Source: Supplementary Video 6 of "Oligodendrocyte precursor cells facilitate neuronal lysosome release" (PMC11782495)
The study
The authors examine contacts between processes of oligodendrocyte precursor cells (OPCs) and neuronal cell bodies in mouse brain and in culture, and ask whether these contacts matter for lysosomes in neurons.

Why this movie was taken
It is one of three conditions filmed: neurons cultured alone, neurons touched by OPCs in co-culture, and neurons in co-culture without OPC contact (this one, going by the file order and the supplement). Primary mouse cortical neurons carry AAV8-hSyn-hM3D(Gq)-mCherry (white), a receptor that lets the drug CNO activate them; the paper says CNO was used in this experiment, but not when it was added relative to this clip. OPCs are labelled with CellTrace-CFSE (green). Alexa647 anti-LAMP1 antibody (magenta) is in the medium; it binds the inner part of LAMP1, which is exposed when a lysosome fuses with the cell surface. The paper does not say what the brightest white spots are. Single-panel confocal view; printed clock 0:00:00 to 0:31:31, 94 frames, about 20 s apart on average. Scale bar 5 µm.

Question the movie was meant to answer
Does anti-LAMP1 signal appear on a neuron without OPC contact, and if so where, when and how much?

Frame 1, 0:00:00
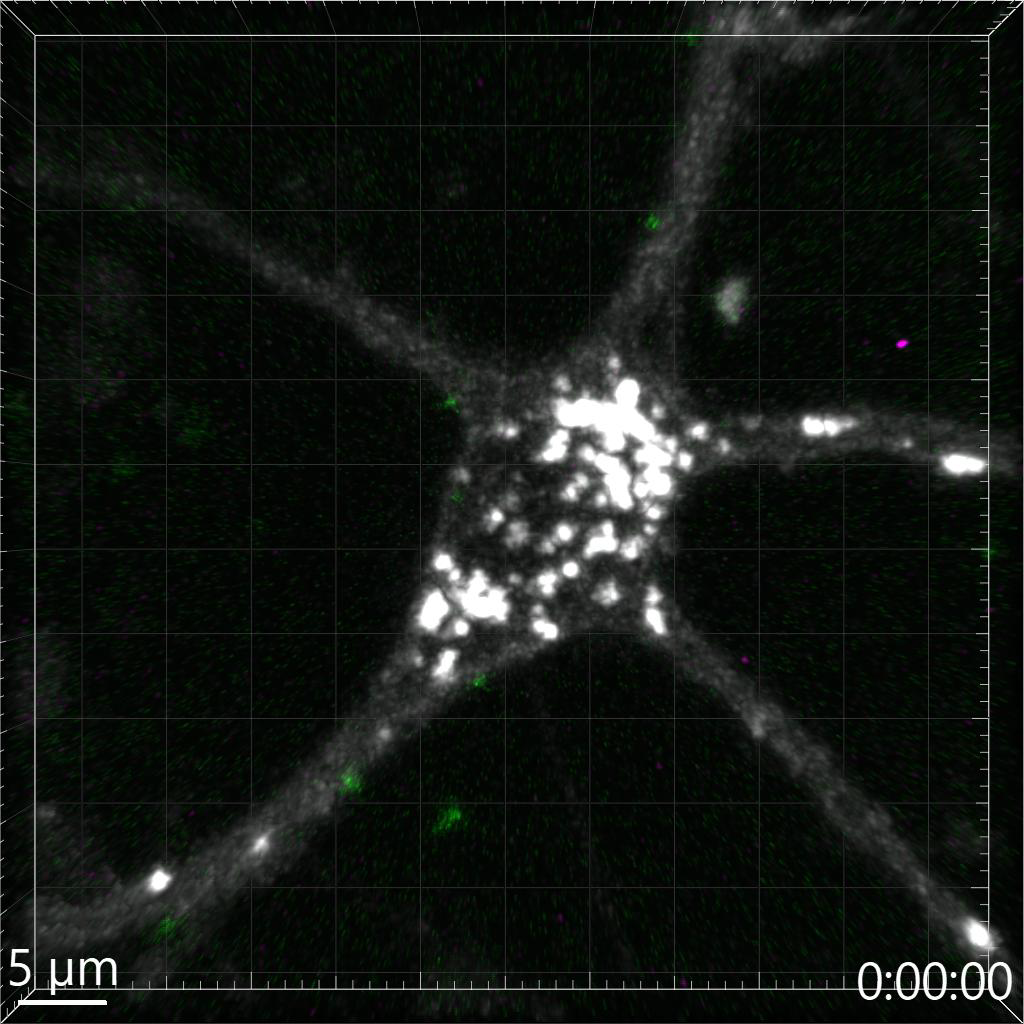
This cortical neuron carries many lysosomes, which digest cargo delivered by endocytosis and autophagy and can also fuse with the plasma membrane to release their contents. Fusion turns the inner domain of LAMP1 outward, where antibody in the medium can bind it. Anti-LAMP1 spots on the neuron would therefore report LAMP1 at the surface. They mark a fresh fusion only if antibody was already present, because antibody that has just arrived also binds LAMP1 exposed earlier. CNO acting on hM3D(Gq) should raise intracellular calcium, a known trigger of lysosome fusion, so this clip asks how much release occurs without OPC contact.

The hM3D(Gq)-mCherry receptor faintly outlines the soma and its five processes. Its label also fills bright puncta, crowded in the soma near the bases of two processes and scattered along several processes. These are probably endolysosomes holding internalised receptor or the mCherry cut from it, which survives in lysosomes (shown for another mCherry fusion, PMC3931630), but Golgi or receptor aggregates are possible and nothing here identifies them.

No CFSE-labelled OPC process reaches the soma; only small specks lie on or beside the neuron, possibly OPC debris. The one strong anti-LAMP1 spot lies off the cell, probably antibody aggregate or debris, and the medium shows almost no diffuse antibody signal. The neuron thus starts with no clear surface LAMP1 signal.

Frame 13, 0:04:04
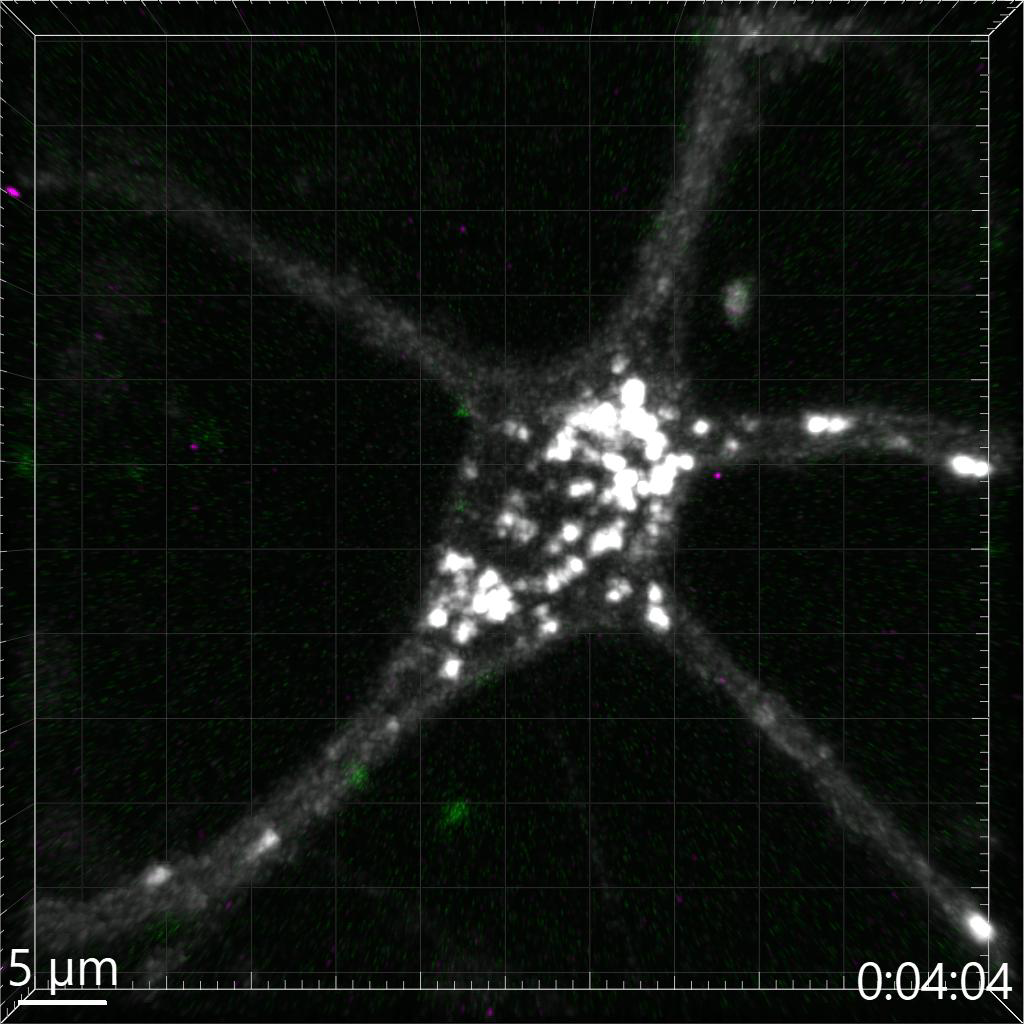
The neuron gains no lasting anti-LAMP1 label during these four minutes. Anti-LAMP1 specks appear in a different place almost every time, mostly off the cell, and none persists on the soma or processes. The off-cell spot seen at the start is gone by 0:00:41, which favours an antibody aggregate drifting in the medium over fixed debris. The speck now just outside the soma, by the base of one process, is equally isolated, so it cannot yet count as lysosome fusion. The medium still shows almost no diffuse antibody signal, so labelling may not yet be effective: LAMP1 could be at the surface, or lysosomes could be fusing, without being reported.

The receptor-filled compartments are still moving. Within the soma they shift by roughly a micron or less and the dense cluster loosens, while those in the processes hardly move. This probably reflects short, reversing motor-driven steps plus tethering, as is common for endolysosomes, though their identity remains unproven. No CFSE-labelled OPC process has arrived, so the neuron still serves as a no-contact case.

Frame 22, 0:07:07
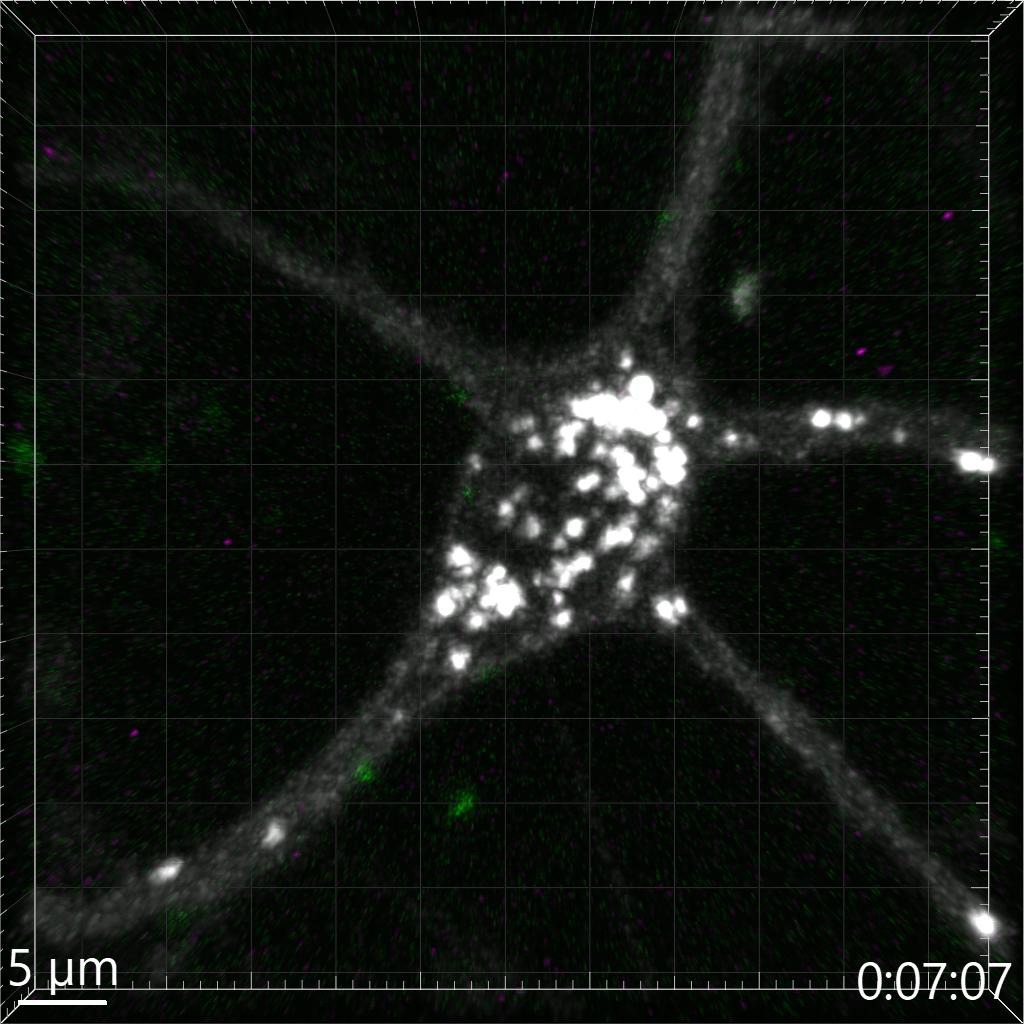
The neuron still has no established anti-LAMP1 label, but the antibody signal around it is changing. From about 0:06:06 a faint anti-LAMP1 haze rises over the whole field, off the cell as well as near it, which suggests that more antibody is reaching the neuron or that far-red detection is improving. In step with it, specks appear at 0:06:46 and again at 0:07:07 beside the far end of one process, and a spot appears off the cell. The earlier speck beside the soma is gone by 0:04:24, so it was probably antibody drifting in the medium. The near-absence of antibody signal until now means the first six minutes cannot be read as a failure to release lysosomes, and CNO timing is unknown as well.

The receptor-filled compartments rearrange without visibly leaving the soma. The dense cluster draws into a more continuous band by about 0:06:06. Between 0:05:25 and 0:06:06, a pair at the mouth of another process changes from end-to-end to side-by-side, a shift of roughly a micron beyond the cell's slight overall drift. Opposing motor pulls and tethering could explain such local moves, and neither change by itself indicates exocytosis. No OPC process has arrived.

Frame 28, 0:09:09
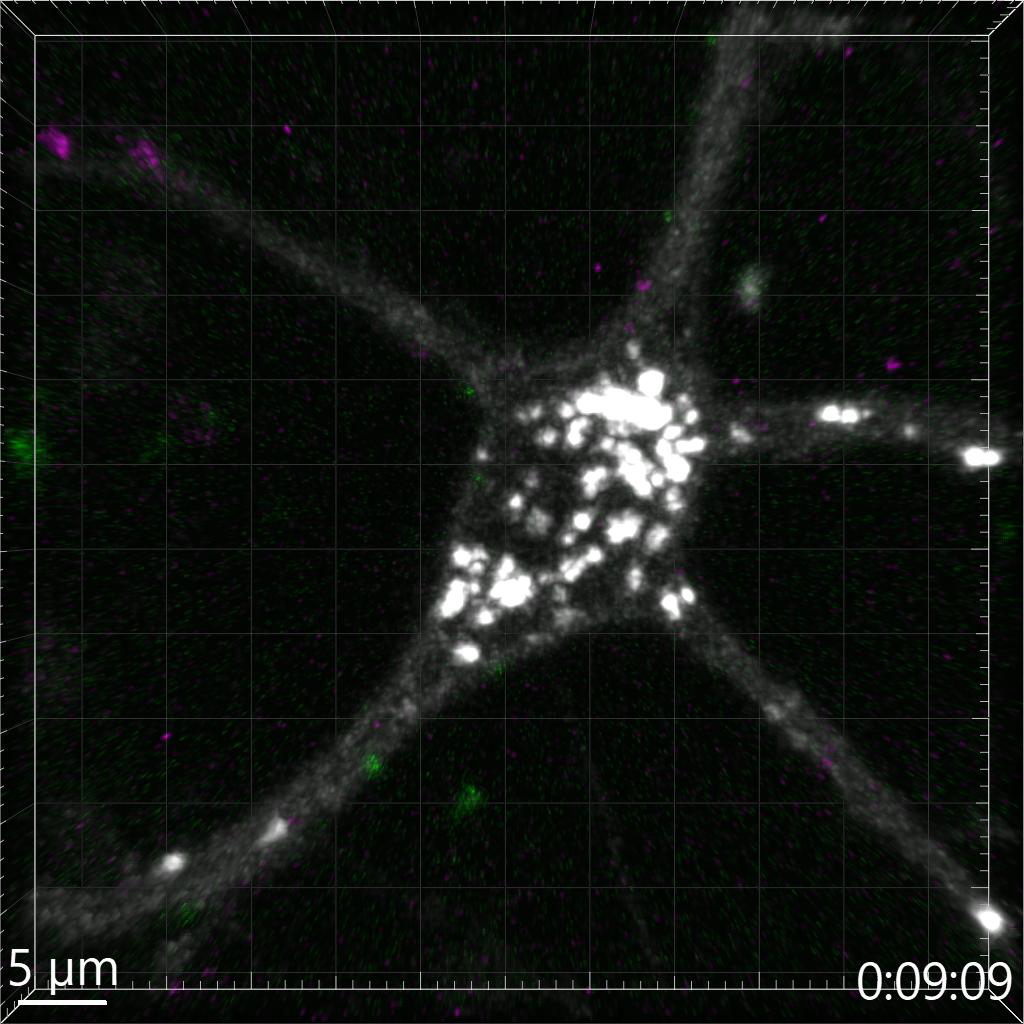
The neuron now gains its first lasting anti-LAMP1 signal, far out on a process rather than on the soma. Two patches about 5 µm apart, more than 20 µm from the soma, build up in place: the outer one from about 0:06:46, the inner from about 0:07:27. Each fills in from several specks rather than flashing at one point. The inner lies on the edge of the process, while the outer sits about 1 µm off its axis, just outside the mCherry outline, so it could belong to an unlabelled neurite.

The same minutes bring a rise in anti-LAMP1 haze across the field, levelling by about 0:08:28, and an off-cell spot that brightens alongside the patches. Antibody arriving and binding LAMP1 already at the surface, or sticking nonspecifically, therefore explains the timing as well as local lysosome fusion does. No bright receptor-filled compartment is seen at either patch.

A smaller spot at the base of another process lasts from 0:08:28 to 0:09:09, too briefly to call. The soma stays essentially unlabelled, though strong mCherry there could hide weak signal. A CFSE-labelled body at the field edge, brighter since about 0:06:46, lies about 18 µm from the outer patch, and no OPC process is visible at either patch.

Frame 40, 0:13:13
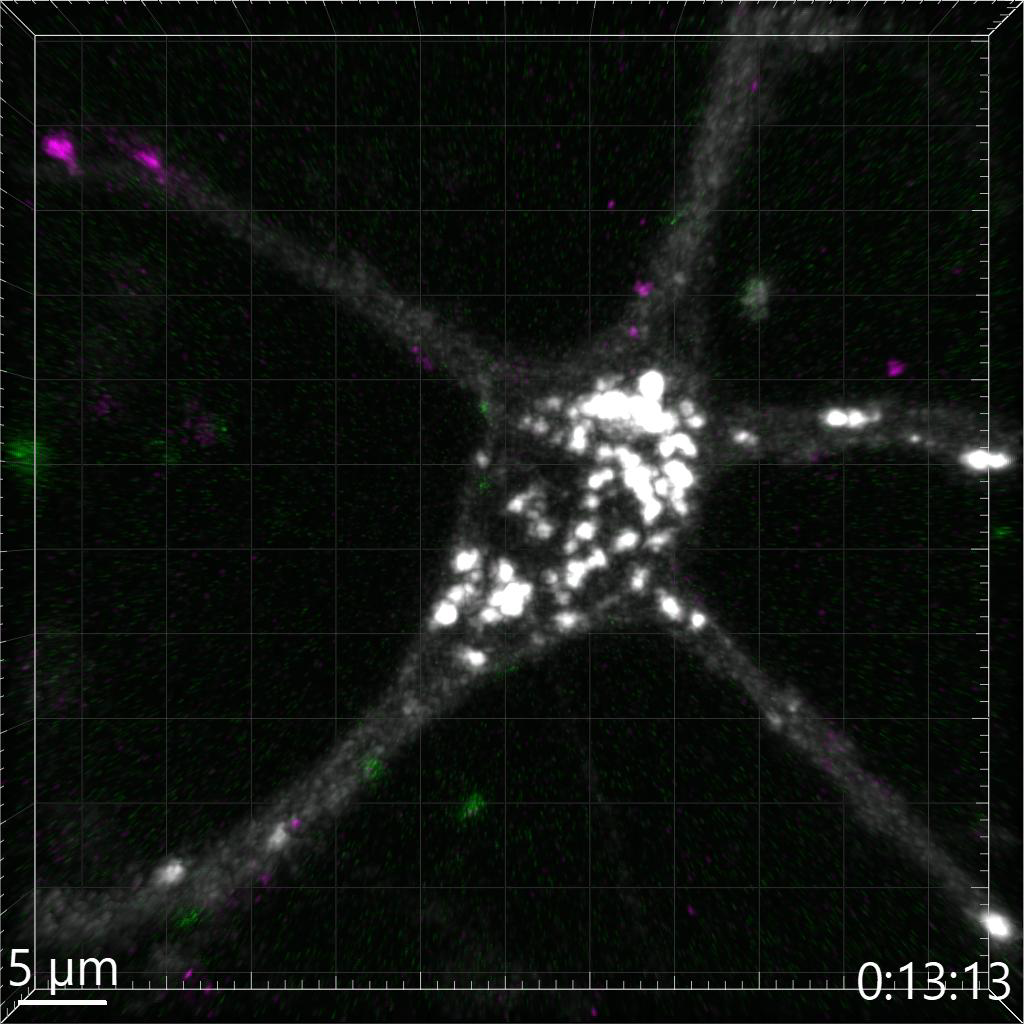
The neuron keeps its anti-LAMP1 labelling, but the gain stops early. The outer distal patch almost doubles until about 0:10:30 and then stays flat; the inner one creeps up more slowly. The spot at the base of another process, too brief to call earlier, has now lasted almost five minutes and has levelled too, and a weaker one nearer the soma has joined it since about 0:09:49. A fainter signal flanks the base of the process bearing the distal patches. A steady stream of lysosome fusions would be expected to keep adding label, so a quick rise to a plateau fits antibody saturating LAMP1 that is already exposed at least as well.

An off-cell spot follows the same course, rising until about 0:10:50 and then holding. Neither persistence nor gradual gain therefore proves fusion: antibody can also stick to the substrate or mark an unlabelled neurite.

In the receptor-filled pair at another process mouth, the outer compartment shifts about a micron into the process by 0:10:30, then stays there, probably a short motor-driven step. It gains no anti-LAMP1 signal. No OPC process has arrived, so any exocytosis here is sparse and contact-independent.

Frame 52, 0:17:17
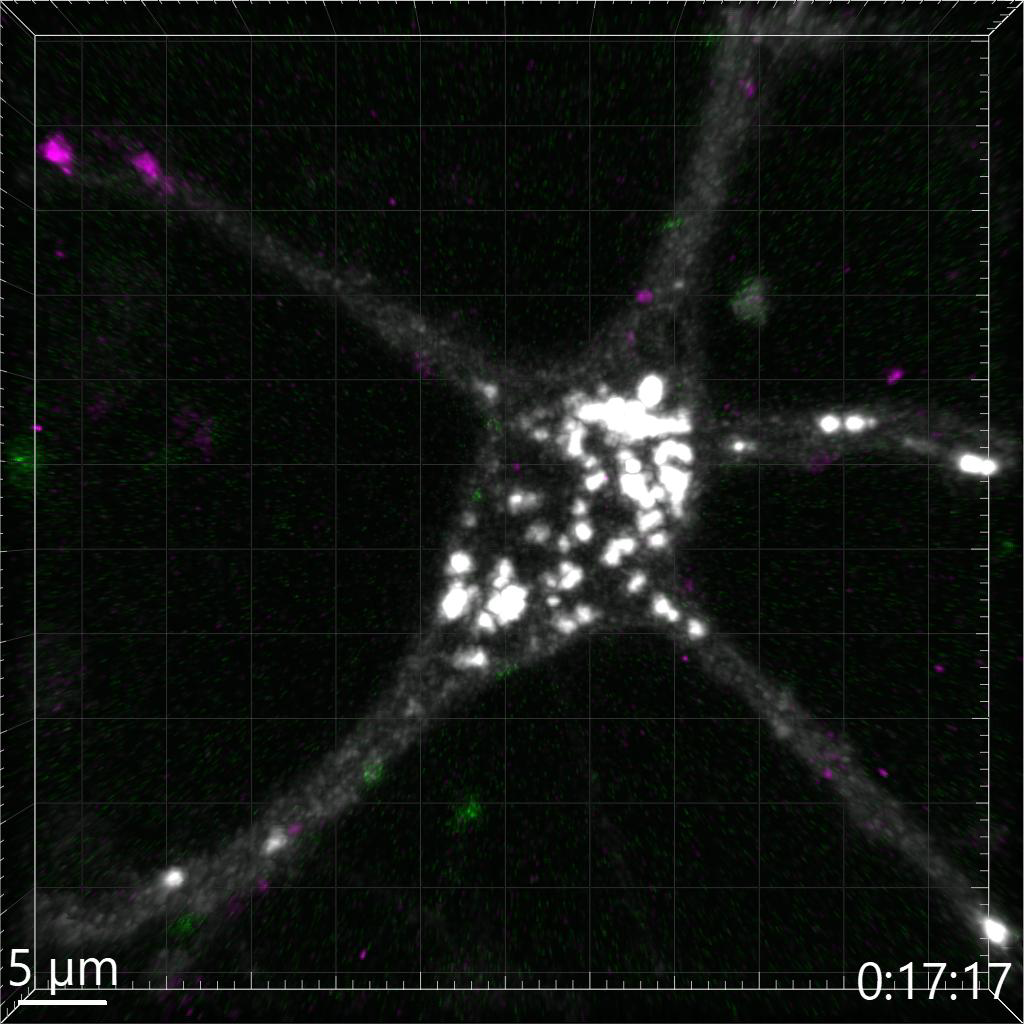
The neuron's anti-LAMP1 labelling stays near its plateau: the sites on its processes persist, but the soma shows only a faint speck that recurs at one place. The outer distal patch has been flat for six minutes, while the inner one gains a little and broadens slightly along the process. This fits LAMP1 spreading a short way in the membrane or antibody still accumulating, and does not require a new burst of lysosome fusion. At the base of another process the stronger spot remains, while its weaker neighbour flickers. On the thickest process, a small anti-LAMP1 spot becomes visible by about 0:14:34, roughly 1 µm from a receptor-filled compartment. Faint, diffuse signal now recurs along the edge of a third process, too weak to call exocytosis. The off-cell spot also persists, so nonspecific binding remains possible.

Receptor-filled compartments keep shuffling within the soma. A small one becomes visible at the mouth of the patch-bearing process by about 0:15:55 and stays there, either transported in or shifted into view. It is still more than 20 µm from the patches, so nothing links it to them. No OPC process has arrived.

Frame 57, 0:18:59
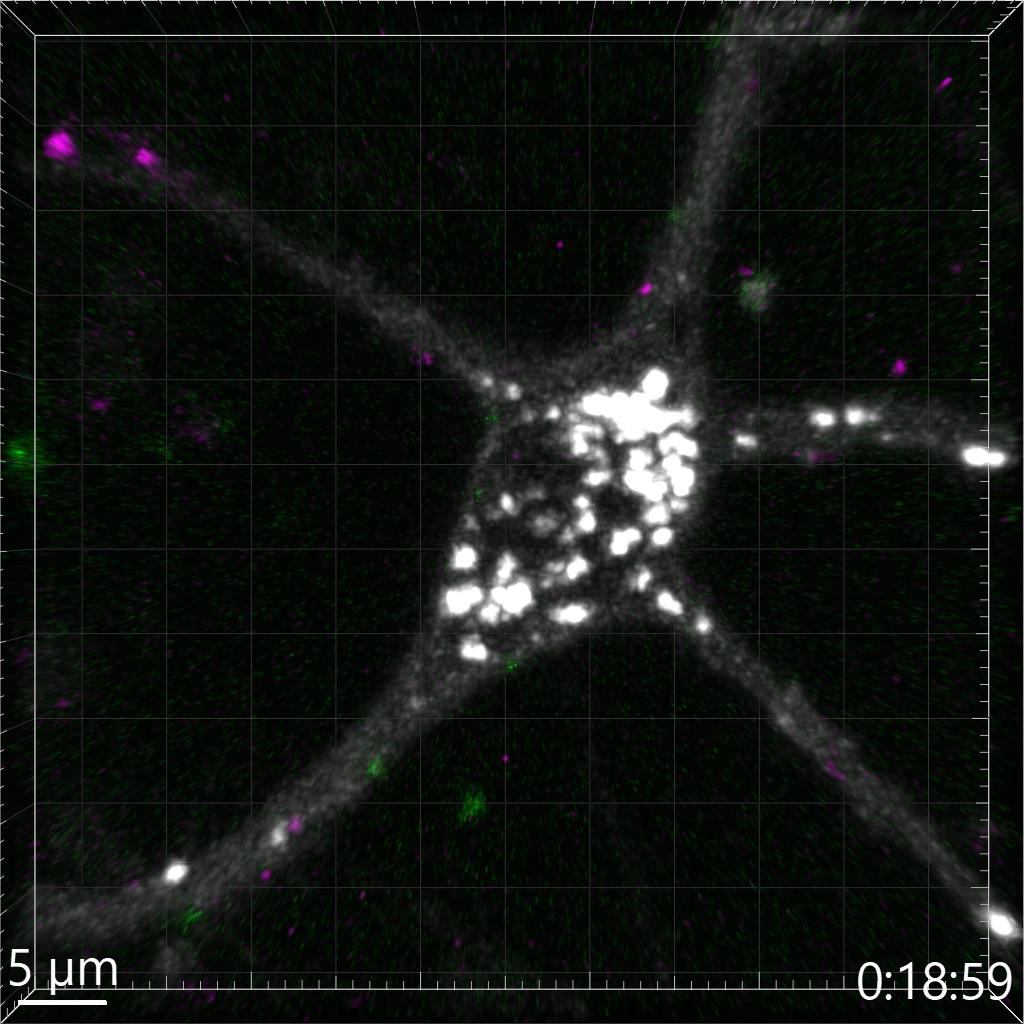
The neuron adds no clear burst of surface LAMP1; its existing sites mostly hold, so any lysosome fusion remains slow and confined to the processes. The outer distal patch is steady, but the inner one alternates between spread and compact and ends compact, so the spreading inferred earlier was not sustained. Near the soma, the stronger basal spot persists while its weak neighbour flickers and is almost invisible at 0:18:59; one dim frame is too little to infer antibody loss or retrieval. On the thickest process, the small anti-LAMP1 spot stays about 1 µm from a receptor-filled compartment throughout. This is a candidate exposure site, but the compartment neither disappears nor dims clearly, so nothing shows that it fused.

Inside the soma, a second small compartment joins the one at the mouth of the patch-bearing process by about 0:18:18 and stays, probably a short transport step. Two others at the soma's edge become one elongated body by 0:17:37, through clustering, overlap or fusion with each other. No OPC process has arrived.

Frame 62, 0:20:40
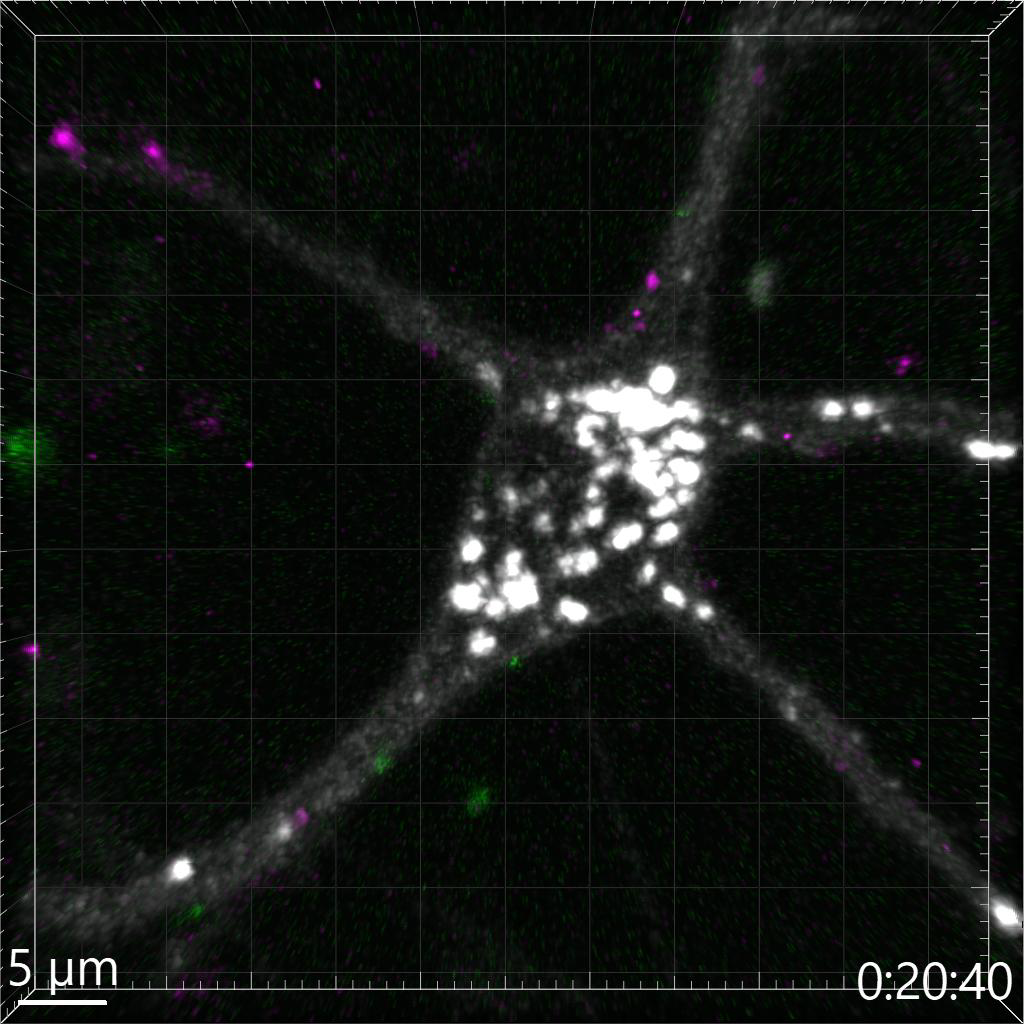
The neuron still gains little detectable LAMP1 at its surface, and the soma remains without a comparable signal. Near the base of one process, the weak neighbour of the persistent spot is visible again at 0:19:19 and stays faint, breaking into a few specks by 0:20:40. It probably fluctuates around the detection limit, though fresh small exposures could also explain it. The inner distal patch again extends faintly toward the soma for about 3 µm, while the outer one holds. Since this spread has come and gone before, it is not good evidence of new lysosome fusion. A new anti-LAMP1 spot also settles off the neuron, at the field edge, from about 0:19:40, a reminder that lasting spots can form away from this cell.

At the mouth of the patch-bearing process, the two small receptor-filled compartments give way after 0:19:40 to one elongated, dimmer body, through clustering, overlap or one moving away. No anti-LAMP1 spot appears there, so nothing indicates exocytosis. The CFSE-labelled body at the field edge is still over 20 µm from the soma and has not advanced, so this is still a no-contact case.

